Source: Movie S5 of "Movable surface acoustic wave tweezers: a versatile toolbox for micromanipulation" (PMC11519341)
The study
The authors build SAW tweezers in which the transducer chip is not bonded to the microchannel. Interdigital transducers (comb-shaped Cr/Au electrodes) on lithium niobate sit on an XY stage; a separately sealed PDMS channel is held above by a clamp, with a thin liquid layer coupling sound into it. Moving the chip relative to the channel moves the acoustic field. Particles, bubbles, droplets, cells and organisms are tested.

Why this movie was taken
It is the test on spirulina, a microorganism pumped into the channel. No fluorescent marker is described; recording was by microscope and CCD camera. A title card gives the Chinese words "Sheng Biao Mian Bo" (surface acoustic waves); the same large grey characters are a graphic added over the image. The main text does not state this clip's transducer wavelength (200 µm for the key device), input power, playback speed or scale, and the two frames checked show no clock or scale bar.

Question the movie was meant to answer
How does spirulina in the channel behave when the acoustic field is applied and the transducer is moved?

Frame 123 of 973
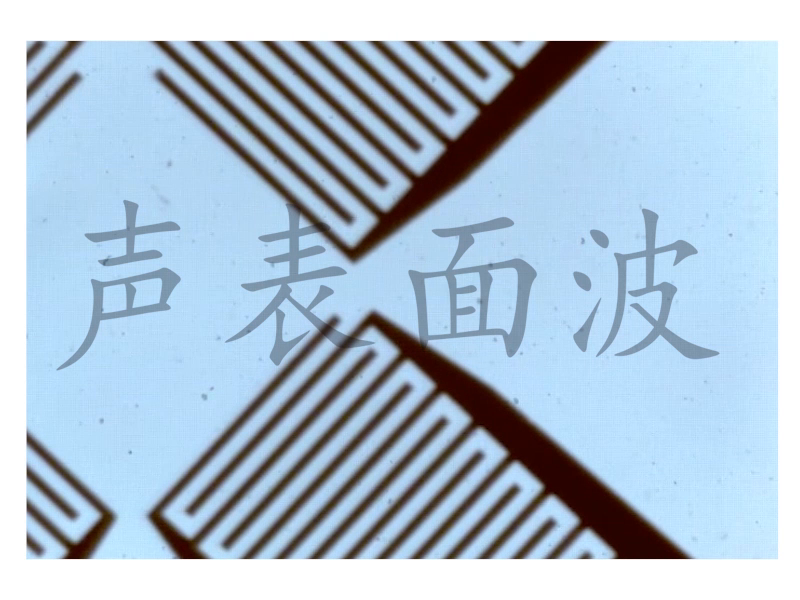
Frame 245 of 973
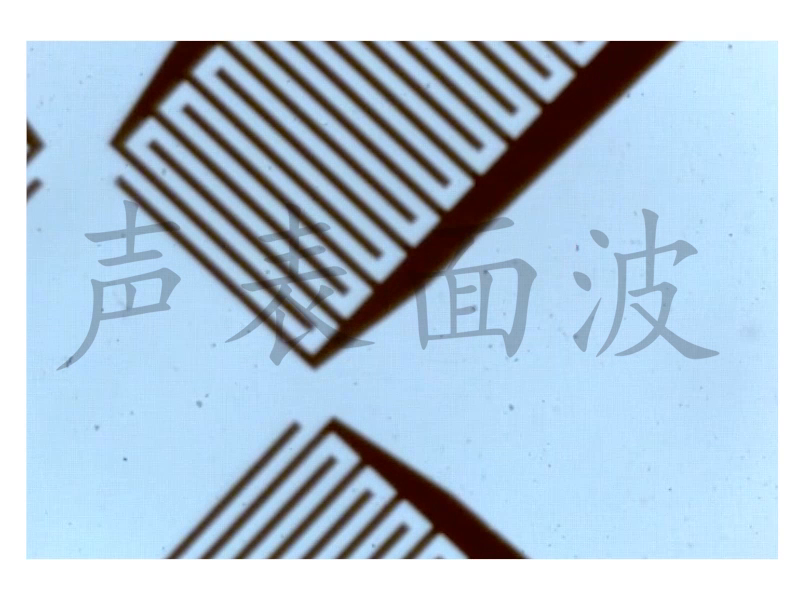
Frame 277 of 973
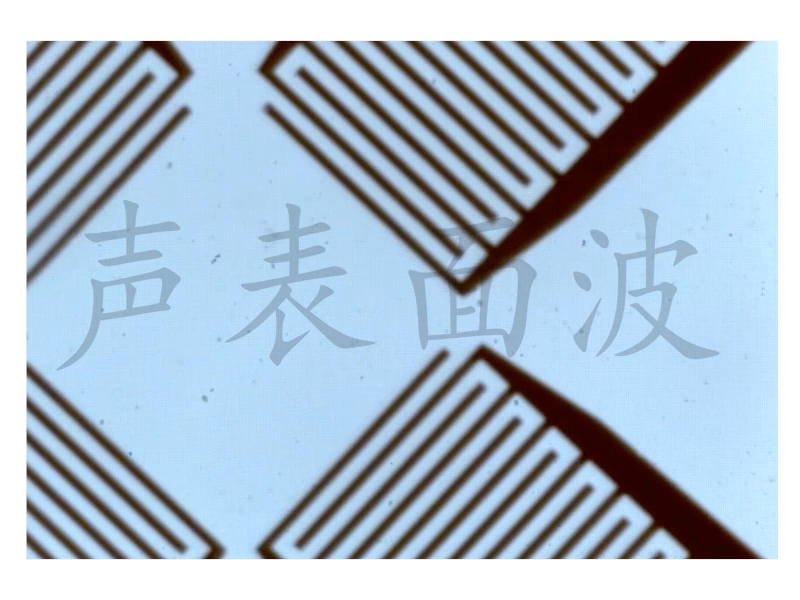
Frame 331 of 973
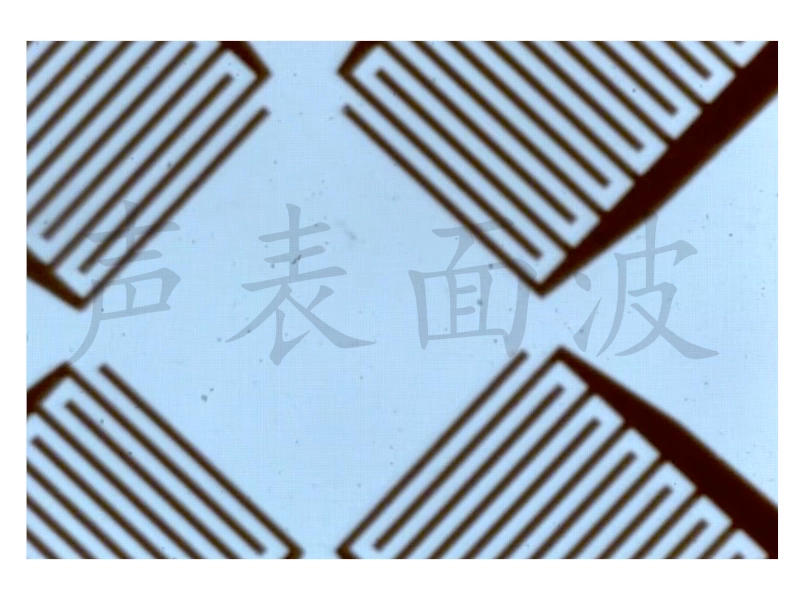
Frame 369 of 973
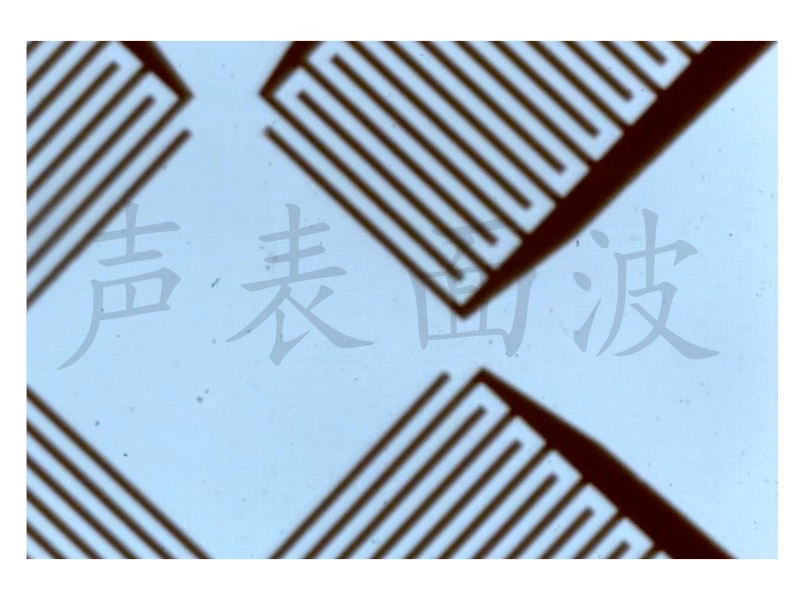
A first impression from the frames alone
Orientation is loose at the first trap site and tightly held at the second. Seen: during the first character the body swings between steep and nearly level (for example frames 83, 111, 194, 245). After recapture it lies mostly parallel to the fingers of one transducer pair through three characters. The same organism therefore has two orientation regimes that differ by site. Inference: aligning torque may differ between sites because the two beams have unequal local strength, or the height of the body in the channel changed, or input power was changed. If site controls angle, moving cargo by one site could serve to choose its orientation.

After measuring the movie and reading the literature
Trapped spirulina wobbled less later; cause unproven
One spirulina filament held by sound waves pointed nearly the same way at two trapping sites and wobbled more at the first, but with one visit to each site the clip cannot tell whether the site or the passing of time made the difference.

The decisive test, placing one filament repeatedly at each trap at fixed power, cannot be run here. The clip has one filament, one slip and one visit to each site.

The filament is a small coil carried while it traces four characters. I registered the electrodes and measured its long axis in 453 of 454 frames. It sits at one chip position until about frame 253, is left behind by a fast chip move, tumbles through frames 255-261, and is recaptured about 34 px away by 263. With a 25 px finger pitch this fits one diagonal step of the trap lattice (inference).

The wobble is larger in the first period: SD 13.0° against 7.0°. It survives matching for chip speed. Pasted bodies of known angle are read with a robust error of 1.2-1.7° in every period, though 2-3% are read grossly wrong in both. The swings are visible by eye. So the pooled contrast is real in this filament.

Its division into two regimes by site is not secure. Early site 1 is looser than late site 1 (15.7 v 9.6°; difference 3.2-10.9°), and late site 1 does not differ detectably from early site 2. Wobble varies among later passages too. The best changepoint is frame 315, not the slip.

Other measurements favour site. A site-only split fits better than an early/late split at frame 161, a change within site 1 is not significant (p = 0.07, 0.21), and a half-to-half ratio of that size occurs among windows at site 2. Position scatter is larger throughout site 1. The steep spell at 245-253 keeps late site 1 just above every equal window at site 2. I put drift over time at about 50% and site at about 35%.

What site does not do is choose direction: the mean is 54° and then 49°, both near one pair's 47° fingers. That the body lies along a nodal line is expected; the supplement says spirulina is captured along a wave node line, at 5.0 W, in a 301 s run. I found no mention of wobble or of the slip. Fig. S7 could not be opened, so its picture is unchecked. Acoustic torque that aligns elongated particles is known in a travelling wave (PMC10784511, opened). The mechanism here, including power, coupling and height, is untested.

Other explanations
1. SITE SETS THE HOLD (first reader). For: better two-group fit than the 161 split; wider position scatter at site 1 in both halves, 2.0-2.5 v 1.3-1.8 px; late site 1 still has 20% of frames beyond 15° against 13% early and 3-11% later at site 2. Against: early site 1 is looser than late site 1, late site 1 resembles early site 2, changepoint misses the slip; stiffness slopes do not rank the sites clearly. One visit each. About 35%.
2. CHIP SPEED OR DRAG. For: site-2 SD rises from 5.3 to 8.7° with speed. Against: contrast survives matching; motion and offset terms explain 10-13% of variance. About 5%.
3. OVERLAY OR MEASUREMENT ERROR. Pasted bodies of known angle are read with robust error 1.2-1.7° in all periods. Gross errors over 15° occur in 7 of 336 pastes at site 1 and 18 of 740 at site 2, giving plain SDs of 4.7-5.6° and 1.8-10.6°, so they do not favour the contrast but do add noise. Off-overlay frames early in site 1 still read 14-15° v 8° at site 2, but only 6-10 early and 1-4 late frames exist. The chip-fixed smudge has SD 5.1 and 7.1°, the opposite order. About 5%.
4. POWER OR HEIGHT CHANGE AT THE SLIP. None is recorded; body length is 14.3 v 14.5 px. Not excluded; remaining 5% with other causes.

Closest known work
PMC11519341 (source; opened, passages): same experiment, capture along a node line; gives no angle statistics or trap-to-trap slip in the parts read. PMC10784511 (opened, passages): acoustic radiation torque aligns prolate particles, with the long axis along a travelling wave at 141 MHz; same class of torque, but travelling wave, polymer particles and separation use. PMC4814581 (not opened, abstract): rotation of C. elegans by bubble vortices. PMC13161404 (not opened, abstract): spirulina aligning in flow without sound. Left as new: one filament's angle trace across one slip between traps, with no established cause.

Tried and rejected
My first report said the steadying came mostly before the slip. Further tests do not establish that, and the claim is withdrawn. Phase chaining of electrodes was replaced by a mosaic. A first background run returned nothing. Motion regression explained little. Displacement-against-speed stiffness was inconclusive. The first pasted-body test was noisy at site 2 and was repeated by period.

